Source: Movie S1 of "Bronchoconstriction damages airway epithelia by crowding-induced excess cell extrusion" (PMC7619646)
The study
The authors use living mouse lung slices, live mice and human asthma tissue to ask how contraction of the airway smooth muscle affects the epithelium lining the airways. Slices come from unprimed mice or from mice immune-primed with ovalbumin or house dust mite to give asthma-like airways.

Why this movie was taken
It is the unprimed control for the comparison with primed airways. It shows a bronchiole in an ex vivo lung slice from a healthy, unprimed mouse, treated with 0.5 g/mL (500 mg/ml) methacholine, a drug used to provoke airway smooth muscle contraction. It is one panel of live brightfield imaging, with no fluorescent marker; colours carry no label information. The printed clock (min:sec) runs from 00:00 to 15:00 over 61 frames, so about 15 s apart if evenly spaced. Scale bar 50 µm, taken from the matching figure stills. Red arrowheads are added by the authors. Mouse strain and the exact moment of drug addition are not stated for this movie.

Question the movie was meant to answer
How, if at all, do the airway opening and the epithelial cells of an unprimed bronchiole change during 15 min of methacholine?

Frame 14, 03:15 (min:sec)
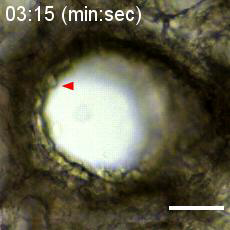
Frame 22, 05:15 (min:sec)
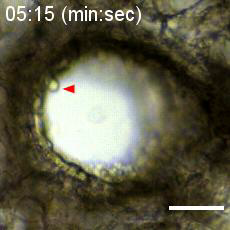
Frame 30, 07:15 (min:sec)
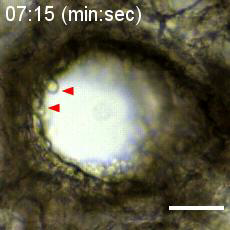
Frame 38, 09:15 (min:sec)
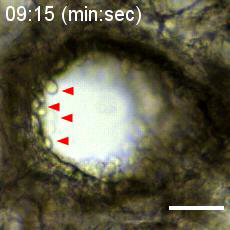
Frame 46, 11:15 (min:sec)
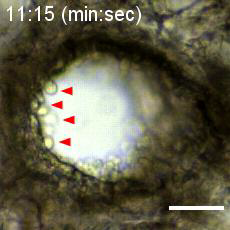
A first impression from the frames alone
Epithelial cells round up without measurable closure of the airway. Seen: at least three refractile bodies of near whole-cell size, plus a paler one, emerge while the outer rim keeps roughly its starting width and no deep fold forms. Known: crowding can drive apical extrusion in epithelia, and methacholine normally shortens airway muscle. Inference: visible narrowing is not required for rounding here. Candidate causes are muscle tension without shortening, hyperosmotic shrinkage at a very high drug concentration, or a direct muscarinic effect on the epithelium. A healthy airway that stays open at a dose this high is itself unexpected, so the muscle may be impaired or desensitised.

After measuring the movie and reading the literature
Airway cells round up without visible narrowing
In one healthy mouse airway given a very concentrated methacholine solution, lining cells rounded up and bulged into the opening although the opening had not narrowed in the plane filmed; why they did so, and whether the concentrated solution itself was to blame, was not tested.

This movie is the healthy control, and there is only one such airway. The tests that would settle cause (an osmolarity-matched solution, drug-free slices, atropine, three-dimensional calibre) are absent and could not be run. What follows separates what is seen from what is guessed.

Seen: on the sharp left wall a bulge appears by 02:30 and a clear ring by 03:00-03:30. It grows to 11-14 µm and stays attached. Three more bodies follow; a fifth, small and pale, was there at the first frame. So 4 of about 5 arose during the record. When the first formed, the opening had not narrowed: all four brightness thresholds were 6-8% above the start, and edge-to-edge widths 6% above. I do not claim real dilation, because primed Movie S2 also rises briefly before it closes. Later the brightest core alone falls 9% below its start. The control for the measure is partial: S2 closure is caught at higher thresholds and weakly by width, S3 by one threshold only. Mild early narrowing of a few per cent, or narrowing at another depth, could be missed.

Elsewhere: of five other movies opened, all primed, only S4 offers partial support. Its cells leave the wall while landmarks do not draw together along the visible axis (+1.6%), but thickening and cross-axis shortening remain possible.

Untested: the cause. The authors' crowding explanation needs a narrowing not measured here, though mild or deeper crowding remains possible (25%). The drug solution is roughly 2.6 M with no osmotic control described, and the same laboratory has shown that hypertonic mannitol roughly doubles extrusion in mouse lung slices (PMC12571905). I put osmotic triggering at 40%, lowered because a body predates the record, bodies grow rather than shrink, and extrusion-pathway inhibitors work at the same drug strength in primed slices. Background shedding stands at 20%. Weak narrowing at this dose is unusual, since mouse slices narrow at 0.1 mM (PMC4989902), but impaired muscle is likewise untested.

The source partly reports this. Its legend says unprimed bronchioles "mildly respond" and marks extruding cells, while the text says excess extrusion spares unprimed controls; a low count reconciles the two. It does not mention the order of events or osmolarity. Fig. 1A itself could not be opened.

Osmotic extrusion in this tissue is already published, so what remains is a possible new instance and a missing control. A mannitol-matched unprimed slice would decide it.

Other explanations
1. Mild, local or out-of-plane crowding, about 25%. For: the authors' reading ("mildly respond"); 200 µm slice seen in one plane; brightest core falls late; calibre measures could miss a few per cent. Against: 4 of 4 thresholds and edge widths show no narrowing before body 1.

2. Background or slicing-related shedding, about 20%. For: 1 of about 5 bodies is present at frame 1; no drug-free movie. Against: 4 new bodies in 15 min on one short arc.

3. Direct muscarinic effect on epithelium (blebbing or secretion), about 8%. For: bodies stay attached. Against: near whole-cell size. Untested; one search found no match.

4. Isometric muscle tension, about 5%. Untestable here.

5. Focus change only, about 2%. Focus shifts, but body 1 forms as a new ring on a sharp wall.

IMPAIRED MUSCLE (first reader's side claim): untested. Mouse slices narrow at 0.1-1 mM methacholine (PMC4989902), so little narrowing at about 2.6 M is unusual; desensitisation, hyperosmolar relaxation (PMC3795350, guinea pig) or poor viability cannot be separated.

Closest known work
PMC12571905 (passages opened), same laboratory: nearest. Same: mouse lung-slice bronchi extrude after an osmotic stimulus (40% hypertonic 20 min, then isotonic), about twofold in 30 min, and extrude at rest. Differs: no methacholine. Left as new: only the possibility that methacholine solution at 0.5 g/mL acts this way, untested.

PMC7619646 (opened): source; crowding explanation.

PMC4989902 (passages opened): mouse slices narrow at 0.1 mM methacholine; no extrusion in passages read.

PMC3795350 (passages opened): hyperosmolar challenge shrinks dispersed guinea-pig tracheal cells and relaxes muscle, but adherent epithelium was refractory to low hyperosmolar doses.

PMC10418241 (preprint): not available.

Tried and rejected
Tissue-ring strain as a constriction test: expands in S1, S2 and S3 alike. Early widening as a drug or osmotic signature: also in S2, about 2 min, and S6, so not specific. Relative-edge widths: work weakly in S2 (-9%), fail in S3. Low thresholds in S2: flooded by tissue brightening. Tissue brightening as optical clearing: strong in S2 and S3, patchy in S1. First phase-correlation drift estimate: disagreed with local tracking. S4 epithelial height: 22-30 px rising to about 30-32 at most body-free positions, edge blurred, so thickening is not excluded.

